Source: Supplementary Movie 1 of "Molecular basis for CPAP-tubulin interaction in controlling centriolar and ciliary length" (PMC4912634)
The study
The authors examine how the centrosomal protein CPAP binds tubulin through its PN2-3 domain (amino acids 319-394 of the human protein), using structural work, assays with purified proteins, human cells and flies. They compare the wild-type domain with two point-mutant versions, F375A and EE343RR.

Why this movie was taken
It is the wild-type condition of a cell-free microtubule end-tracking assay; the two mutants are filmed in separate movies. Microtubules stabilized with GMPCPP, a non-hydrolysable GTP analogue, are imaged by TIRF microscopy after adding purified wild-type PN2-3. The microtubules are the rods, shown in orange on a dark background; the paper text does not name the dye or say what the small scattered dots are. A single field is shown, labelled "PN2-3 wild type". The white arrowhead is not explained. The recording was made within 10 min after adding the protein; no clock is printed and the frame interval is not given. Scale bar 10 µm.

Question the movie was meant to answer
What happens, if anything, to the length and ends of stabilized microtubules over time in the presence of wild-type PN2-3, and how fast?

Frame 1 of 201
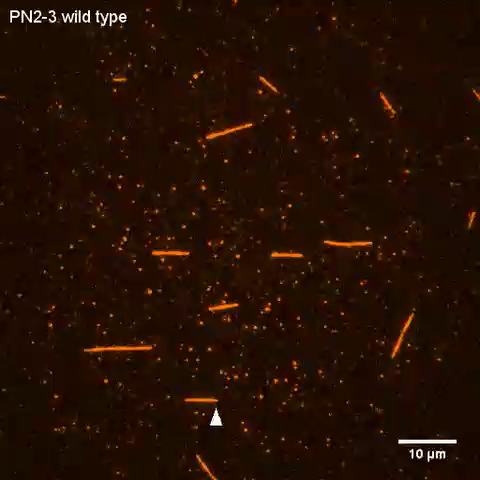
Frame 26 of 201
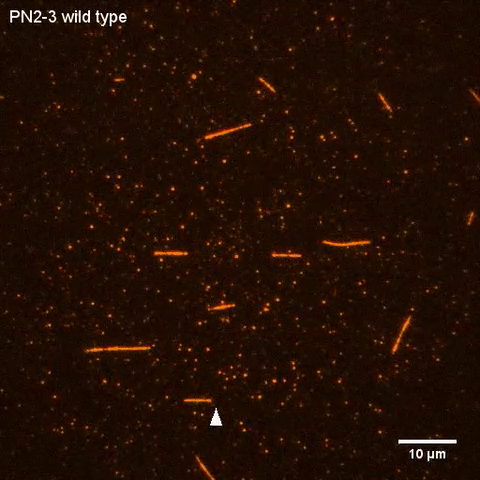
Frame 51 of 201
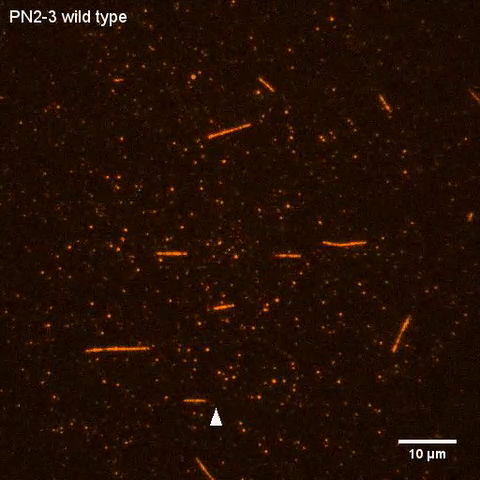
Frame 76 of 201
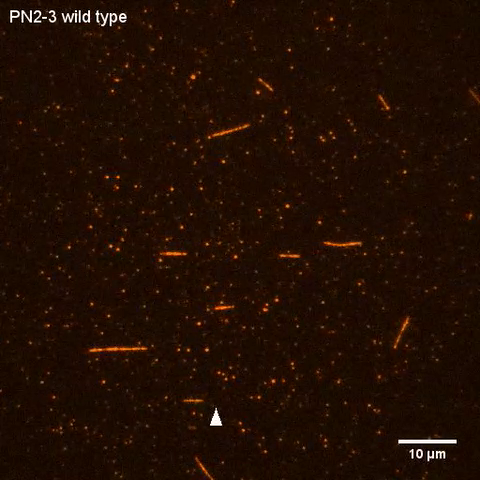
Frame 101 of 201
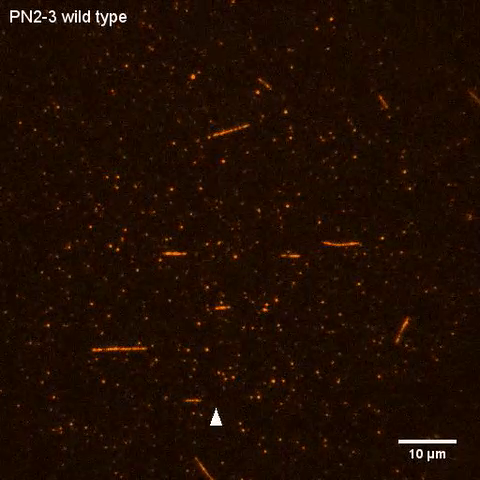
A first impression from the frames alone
Each microtubule has a fast and a slow end, and the fast ends face different ways. Seen: the marked and curved filaments recede mainly at their right ends, while the left-centre horizontal and upper diagonal filaments recede mainly at their left ends. Nearly parallel filaments therefore lose opposite ends, which argues against flow or drift as the cause. Established: plus ends expose β-tubulin, and PN2-3 is reported to contact the β-tubulin surface exposed there. Inference: PN2-3 may act mostly at plus ends. If so, the puzzle is how a domain that covers that face speeds departure of the terminal dimer when it might have been expected to cap it. Naturally unequal end stability, amplified by PN2-3, is an alternative.

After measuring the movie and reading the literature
CPAP fragment erodes microtubules faster from one end
With a tubulin-binding piece of the centriole protein CPAP, 11 of 12 tracked stabilized microtubules in this one film shortened more than twice as fast at one end as at the other, the fast ends faced different ways, and which end (plus or minus) is the fast one was not tested.

Microtubules are polar: β-tubulin faces out at the plus end, α-tubulin at the minus end. The first reader noticed that in wild-type PN2-3 each stabilized microtubule seems to lose one end quickly and the other slowly, with fast ends facing different ways. Polarity was not marked and there is no no-protein control, so what follows establishes the asymmetry, not its cause.

After removing a small drift, both ends of 12 microtubules were tracked. The fast end recedes at a median 5.35 nm/s and the slow end at 1.13 nm/s (3 s interval). The ratio exceeds 2 in 11 of 12, and the four named filaments behave as described. Because the larger of two rates is always 'fast', I compared real pairs with randomly re-paired ends: 12 of 12 straddle the pooled median, against 6.3 by chance (p=0.0014). This count falls to 10 of 12 at the strictest threshold and to 8-10 of 12 in the first half, while rates and ratio hold. No common direction is detected. Internal speckle is stationary in 6 of 6 testable filaments, so ends are lost rather than filaments sliding.

EE343RR repeats the asymmetry in 16 of 16 usable filaments by fitted rate (19.7 vs 2.6 nm/s), although one lost similar lengths at both ends. In F375A, 22 usable filaments hardly change (faster-end median 0.25 nm/s). Six F375A filaments were excluded by eye; three had apparent one-ended losses.

Does PN2-3 act mostly at plus ends? The movie cannot say. Slow ends as a group also beat F375A (p=0.0009), suggesting unequal action at both ends, but 5 of 12 wild-type slow ends lie within the F375A range, and the slow-end rise with EE343RR is not significant (p=0.12). The puzzle of a cap that speeds loss has a ready candidate answer: the authors place destabilizing activity mainly in outer-face PN2-3C, with PN2-3N a weak binder, and the mutation said to unmask the β surface shrinks microtubules faster. Intrinsically unequal ends scaled by PN2-3 remain a live alternative.

The paper partly shows this: Figure 4b kymographs for wild type and EE343RR are one-sided, but rates are pooled and the passages read name no fast and slow end. Asymmetric depolymerization of the same substrate is known for KIF2A (PMC10450741), and CPAP's tubulin-binding domain is described as a plus-end cap. Three key CPAP papers could not be read.

Verdict: a countable observation already visible in a published panel; a new case of a known kind, end identity unresolved.

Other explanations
1. Ends are intrinsically unequal and PN2-3 scales both alike (about 35% as the whole account; overlaps the main reading). For: many slow ends also respond; WT and EE343RR ratio intervals overlap (3.1-7.0 and 6.1-20). Against: the EE343RR ratio looks larger (9.4 vs 4.5). F375A has too little end loss to give a baseline ratio.
2. Spontaneous decay from lack of free tubulin, unrelated to PN2-3 (about 5%). For: GMPCPP seeds shrink without soluble tubulin (PMC11756378), and no no-protein control exists. Against: most F375A microtubules stay fixed for 10 min.
3. Flow, drift or gliding (under 3%). Drift is common to the field and corrected; fast ends face different ways; speckle is stationary; seeds are biotin-tethered.
4. Bleaching or thresholding (under 5%). F375A bleaches with little end recession; three thresholds give the same WT rates. Against dismissal: F375A faster-end median rises from 0.13 to 0.54 nm/s with stricter threshold, a bias comparable to the slowest WT slow ends, so it matters for the slow-end claim.
5. Chance differences between ends, such as tethers, defects or adsorbed dots (about 10% as main cause). Could explain stalls and filament 121; does not predict the pairing result, though that weakens to 8-10 of 12 in the first half.
6. Minus end is the fast one (about 40%). Not excluded; KIF2A is strongly minus-end biased on the same substrate.

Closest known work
Nearest opened: PMC10450741 (passages read): KIF2A depolymerizes GMPCPP microtubules strongly asymmetrically, minus-end biased by polarity-marked seeds; MCAK is symmetric. Same: substrate, TIRF, one fast and one slow end. Differs: ATP-driven kinesin, polarity known. Left as new: the end-resolved count for motor-free PN2-3 and EE343RR, without end identity.
PMC4912634 (opened): source; one-sided kymographs printed, not counted or discussed in passages read.
PMC11756378 (passages read): CPAP's tubulin-binding domain described as capping plus ends and occluding tip-exposed β-tubulin; GMPCPP seeds shrink without tubulin. Passages read give no end-resolved shrinkage by PN2-3 alone.
PMC6618852 (opened, keyword search found no end-specific text): katanin depolymerizes stabilized microtubules.
PMC2652345 (2009 PN2-3 sequestration paper): tried, not openly readable. Sharma 2016 and Campanacci 2022, cited in PMC11756378, were searched for and not found; any of the three could contain end-resolved data.

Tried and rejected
First kymograph run summed the wrong image axis; repeated correctly.
Exclusions, chosen by eye after tracking: EE343RR 5 (too short a track), 34 (short) and 142 (edge merged with a neighbouring segment); 5 and 34 were also asymmetric, 142 uninformative. F375A 2, 5, 6, 35, 70, 95 (crossings, long dim or curved filaments, tracker jumps). Of these, 2, 6 and 95 gave apparent one-ended losses of 3.8-4.7 nm/s; kymographs of 2 and 95 show dim or uneven lattice rather than a moving edge, and 6 is bent, but some real loss is not ruled out. F375A filament 57, kept, gave 2.2 nm/s at one end.
Sliding, common drift, threshold choice and random pairing were tested and rejected as the main cause. Growth movie viewed as a polarity reference; different filaments and construct. A constant rate per end is not supported.

